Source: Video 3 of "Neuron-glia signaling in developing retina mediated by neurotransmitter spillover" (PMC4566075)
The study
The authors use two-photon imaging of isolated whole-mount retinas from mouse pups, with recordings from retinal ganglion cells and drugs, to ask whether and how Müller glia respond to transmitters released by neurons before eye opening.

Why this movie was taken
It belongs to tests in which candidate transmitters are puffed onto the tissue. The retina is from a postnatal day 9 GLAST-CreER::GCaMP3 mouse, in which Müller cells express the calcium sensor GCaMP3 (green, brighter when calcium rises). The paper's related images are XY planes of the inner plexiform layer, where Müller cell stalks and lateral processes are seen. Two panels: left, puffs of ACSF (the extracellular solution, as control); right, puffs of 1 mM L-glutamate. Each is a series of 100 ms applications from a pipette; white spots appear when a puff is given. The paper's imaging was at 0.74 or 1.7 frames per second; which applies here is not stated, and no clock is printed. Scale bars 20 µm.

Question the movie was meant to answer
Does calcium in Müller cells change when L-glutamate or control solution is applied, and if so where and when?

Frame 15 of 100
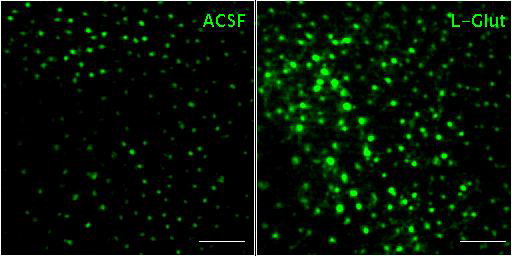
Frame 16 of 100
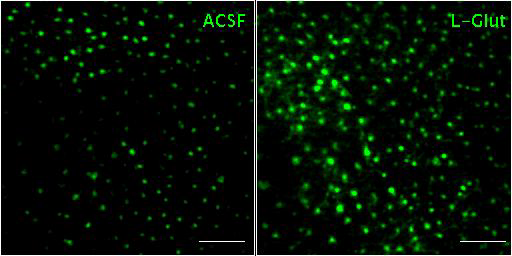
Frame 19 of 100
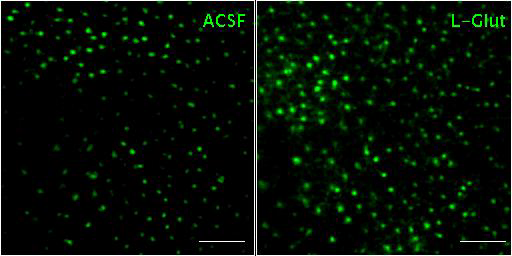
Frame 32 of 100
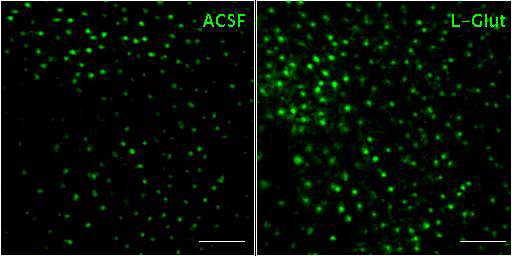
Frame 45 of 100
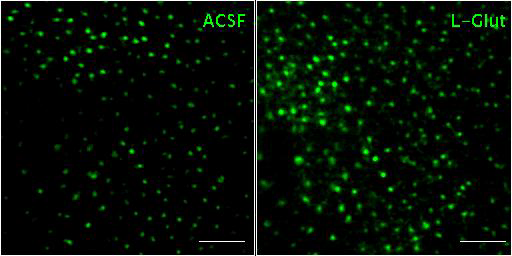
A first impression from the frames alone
An angular, process-like patch appears in the late phase of all three glutamate responses. In the close-ups, a small triangular patch beside the late-rising stalk is visible near frames 15-16, again near 54-57, and most clearly at 85-87. It is weak or absent between puffs. The notes describe it only after puff 3. Its shape differs from the round stalks. Inference: it may be a sheet-like lateral process whose calcium rises after each puff, which would be better evidence for process signalling than diffuse haze. A neighbouring stalk tilting into the plane in the same way each time could look identical, and at frame 87 the patch fades before the stalk.

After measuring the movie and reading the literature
Glial spot brightens after each glutamate puff
In one field, a small patch of glial cell beside a bright stalk lights up a few frames after each of three glutamate puffs, as 50 of 164 other tracked spots do, and its outline is too ordinary to show whether it is a side branch or another stalk.

Whether this patch is a side branch or a stalk cannot be decided: the movie has no structural marker, no depth stack, and no ACSF puff that moves the tissue equally. What follows concerns one patch in one retina.

Müller glia span the retina as thin stalks, seen end-on here as dots, and at P9 they are extending side branches. The first reader saw an angular patch beside a stalk after each glutamate puff and suggested a side branch whose calcium rises.

A patch fitting the description lies about 6 µm from a bright stalk at the edge of the bright group. It brightens in 3 of 3 puffs, peaking at frames 15, 55 and 86 at 3.3-3.8 times its post-puff level. It is faint between puffs, not absent.

Is this calcium or movement? Movement matters: in quiet frames, brightness tracks displacement (r = 0.71), and at frames 51 and 81 the patch doubles as the stalk dims. But quiet frames never exceed 63, against peaks of 169-201. Comparing frames at equal displacement, all 6 late frames with a match, from puffs 1 and 2, are at least twice as bright as any matched quiet frame. Puff 3 has no matching frames. The rise also comes 2-4 frames after the largest shove. No ACSF spot, 0 of 63, behaves this way. I infer a calcium rise with a smaller mechanical blip before it. Depth movement is unmeasured, and the patch lags the median responder in all three puffs, so pure refocusing keeps about 12%.

The patch is not special. Fifty of 164 other spots also rise more than 1.5-fold after every puff, and 24 of 51 responders, the patch included, are at least as elongated. It was nearly round after puff 1. Its 3.4 by 2.4 µm is close to the 2-3 µm called a stalk in later work. Compression and saturation coarsen the outline. It does not fade before its neighbour: half-decay is level or up to 0.6 frame later. A deep trough separates the two, so no in-plane sheet joins them. I lean to an oblique stalk, about 50% against 30% for a process.

Little is new. Fig. 3 plots glutamate-evoked responses with stalks and processes pooled, and the Figure 1 supplement shows non-round regions responding to waves. PMC8806189 separates process and stalk calcium directly. Non-round responders also occur in Videos 1 and 2. The brightening is real in these pixels, ordinary in kind, and weak evidence for process signalling.

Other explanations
1. An oblique or thin stalk that responds to glutamate (about 50%, a form of the best explanation). For: 3.4 x 2.4 µm is close to the 2-3 µm puncta called stalks in PMC8806189; shape within the responder range; no in-plane link; brightness depends on displacement. Against: dim at rest, non-round in puffs 2-3.
2. Lateral process or sheet that responds (about 30%). For: dim at rest, non-round, P9. Against: no visible connection, near-round in puff 1, no lead over the stalk, and later than the median responder; no structural marker.
3. Tilt or focus alone, without calcium (about 12%). For: r = 0.71 with displacement in quiet frames, onset bumps in 2 of 3 puffs measured, lateness, no matched frames for puff 3, no matched ACSF control. Against: 6 of 6 matched late frames far exceed their quiet matches.
4. Compression or saturation shaping the outline (about 30% as contributor, under 3% as cause of the signal). Against: orientation is similar, 114-126 degrees, in puffs 2 and 3, though not in puff 1.
5. Spill from the saturated stalk (about 3%). Against: clear trough between them.

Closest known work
Nearest: PMC4566075 (source, opened in part): the same glutamate response, and transients in both stalks and non-round ROIs. It pools them for puffs and does not follow this patch.
PMC8806189 (Tworig et al. 2021, opened in part): P9-P12 mouse; wave-evoked calcium in processes as well as stalks, stalks slightly delayed; calcium responses to iontophoresed glutamate at P9. Differs in indicator, stimulus and separate process ROIs. Our patch does not lead its stalk.
Other search hits were seen only as titles and openings.
Left as new: only that one unidentified patch responds at 3 of 3 puffs, which adds no biological claim.

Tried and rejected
Fixed ROI traces: stalk baseline climbed from 30 to 135 as tissue drifted, so local warping was used. ACSF as an equal-displacement control: rejected, displacement too small; replaced by matched quiet frames within the glutamate panel, which cover 2 of 3 puffs. Low-change blobs as focus controls: circular, since selected for small change. Patch orientation against displacement streaks: streak coherence only 0.16-0.20, not informative. Alternative patch near (333,187): further from the bright group. Frame rate not established, so lags are in frames.

